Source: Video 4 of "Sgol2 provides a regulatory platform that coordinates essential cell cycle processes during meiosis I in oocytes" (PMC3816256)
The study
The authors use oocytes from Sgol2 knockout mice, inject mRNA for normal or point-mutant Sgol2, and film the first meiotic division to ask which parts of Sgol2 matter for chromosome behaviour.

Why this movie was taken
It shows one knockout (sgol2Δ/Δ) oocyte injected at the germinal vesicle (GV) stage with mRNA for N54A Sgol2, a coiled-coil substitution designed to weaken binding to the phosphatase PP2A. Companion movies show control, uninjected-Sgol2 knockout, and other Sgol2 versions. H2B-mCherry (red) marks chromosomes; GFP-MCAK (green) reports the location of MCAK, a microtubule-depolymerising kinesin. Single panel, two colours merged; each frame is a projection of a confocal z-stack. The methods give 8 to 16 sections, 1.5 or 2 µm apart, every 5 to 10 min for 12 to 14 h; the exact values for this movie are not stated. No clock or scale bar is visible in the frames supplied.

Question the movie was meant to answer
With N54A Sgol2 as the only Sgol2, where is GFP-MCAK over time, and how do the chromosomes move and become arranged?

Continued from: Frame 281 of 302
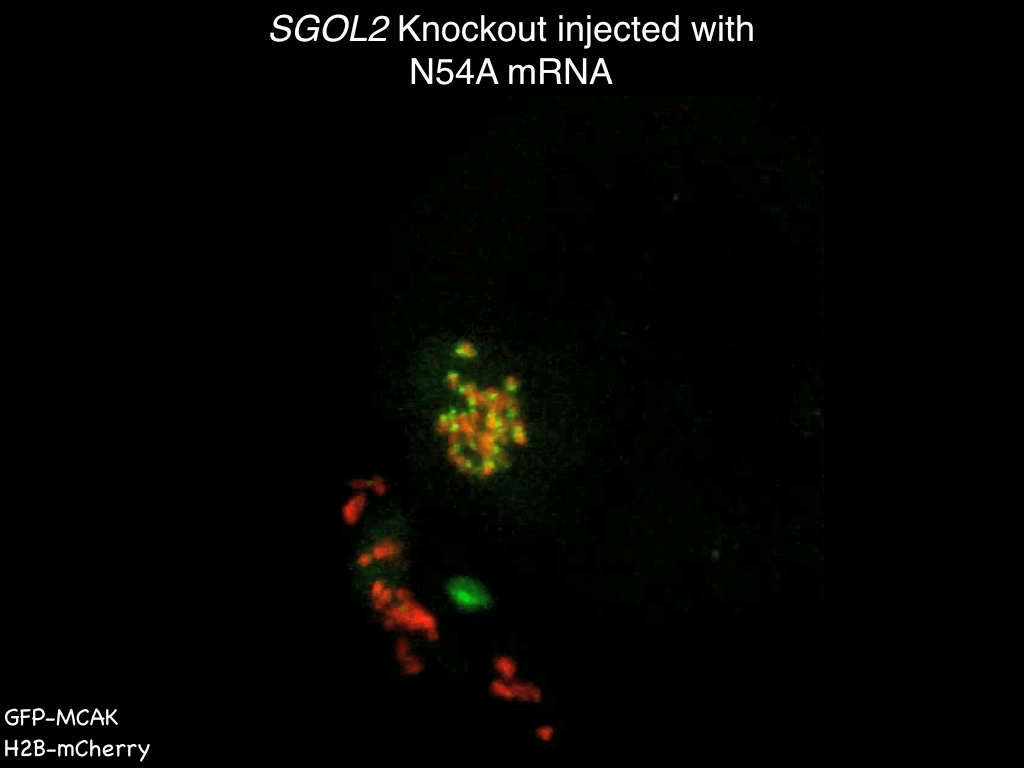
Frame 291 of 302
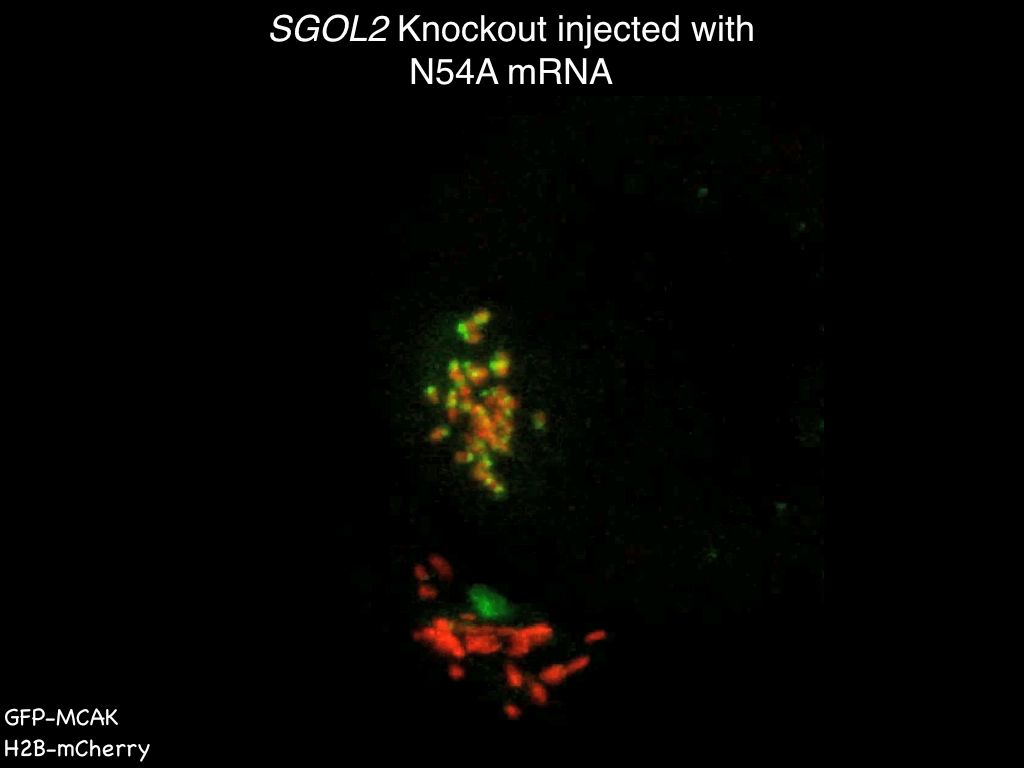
The retained chromosomes have scattered again, so microtubules still cannot hold them in a metaphase II plate. The cluster first stayed compact, with a few units extending from one end, then loosened within one acquisition into a group about a third longer. Small H2B-mCherry units now lie alone on both flanks, and a little group sits apart at one extremity. Several isolated units seem to carry one GFP-MCAK focus, as expected of single chromatids that cannot balance opposing pulls. By the same number of acquisitions after MCAK's return, an oocyte given normal Sgol2 had settled into a compact, ordered rosette of about 20 units. That contrast makes lost protection of centromeric cohesin with N54A the likelier reading. It is not proof: 25 to 33 foci can be made out, more than 20 pairs would give if each pair showed one focus but short of 40 chromatids. MCAK remains near centromeres, so its loss there does not explain the disorder.

In the presumed polar body, the separated groups came together into a bar beside the midbody-like plug, with loose rods beyond it. This weakens my suggestion of fragmentation; rotation and microtubule forces could both contribute. GFP-MCAK foci remain inconspicuous there. The plug is dimmer and more ragged, perhaps from disassembly or a focus change.

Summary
In meiosis I, chiasmata and cohesin hold homologues together while microtubules bi-orient them. Separase then cuts arm cohesin, while Sgol2-PP2A normally protects centromeric cohesin. No clock is shown, so times are frame numbers; each acquisition is held for about five frames, and the last one is at 291.

This oocyte, with N54A as its only Sgol2, gathered its bivalents by about frame 17 and loaded GFP-MCAK onto chromosomes from frame 22. By frame 108, foci marked opposite ends of a bivalent. Bivalents joined and left the central mass until about 185, and the last outlier had joined a compact plate by about 195–199. Homologues parted between 223 and 228, a single acquisition, without a lasting bridge, and GFP-MCAK nearly vanished from chromosomes. It appeared in haze beside each set and in a midzone band, which condensed into a probable midbody (228–257).

GFP-MCAK was back on chromosomes by 252. From 262 to 291, the retained chromosomes scattered, regathered and scattered again without forming a metaphase II plate. Chromatin in the presumed polar body also came apart, from about 243.

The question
GFP-MCAK localises near centromeres during meiosis I (clearest at 108 and 185), leaves at anaphase (228–233) and returns (247–291). The bivalents align late (195–223), segregate as two sets (228–233), then fail to hold order (262–291). In the knockout without added Sgol2, GFP-MCAK fills the spindle but forms no such centromere foci, so N54A restores MCAK loading. Weak PP2A binding therefore does not prevent it. Homologue separation also proceeds.

The later disorder is only partly explained. After MCAK returns, an oocyte given normal Sgol2 settles into an ordered rosette of about 20 units within about eight acquisitions; this one is still scattered after as many. That favours single chromatids and lost cohesin protection, but overlap prevents a secure count (25–33 foci at 291), and prometaphase II remains possible. Scattering in the polar body says little, since it also happens with normal Sgol2. The normal-Sgol2 oocyte formed a plate earlier (about frame 84), but its bivalents also strayed afterwards. With one oocyte per condition and unstated intervals, a delay caused by N54A is not established.

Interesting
1. Centromeres release MCAK around anaphase and regain it by 252. The control oocyte also loses it, and the normal-Sgol2 oocyte loses and regains it, so the cycle does not depend on the mutation; mouse spermatocytes do the same (PMC2652116). Falling Cdk1 or Aurora activity might control it. I am sure of the change, but the cause is a guess. Filming tagged Sgol2 with GFP-MCAK, with kinase inhibitors added at metaphase, would test this.

2. The two chromosome sets come to differ. Foci are present on polar-body pieces at 257–262 but inconspicuous from 267, while they persist in the oocyte through 291. Polar-body foci also fade in the normal-Sgol2 oocyte, though later, so this may be a general decline of the polar body's MCAK, receptors or kinase activity. I am moderately sure, because bright H2B-mCherry or depth could hide foci. Immunostaining MCAK, Sgol2 and Aurora B/C in both compartments would test this.

3. The midzone GFP-MCAK condenses into a plug that outlasts the half-spindle haze, dimming only by 291. A midzone band also forms in the control, the knockout and the normal-Sgol2 oocyte, so it does not need Sgol2. MCAK might trim midbody microtubules. Its persistence is clear, but its identity and function are uncertain, and overexpression could contribute. Labelling tubulin and a midbody protein, staining endogenous MCAK, and inhibiting MCAK after anaphase would test this.

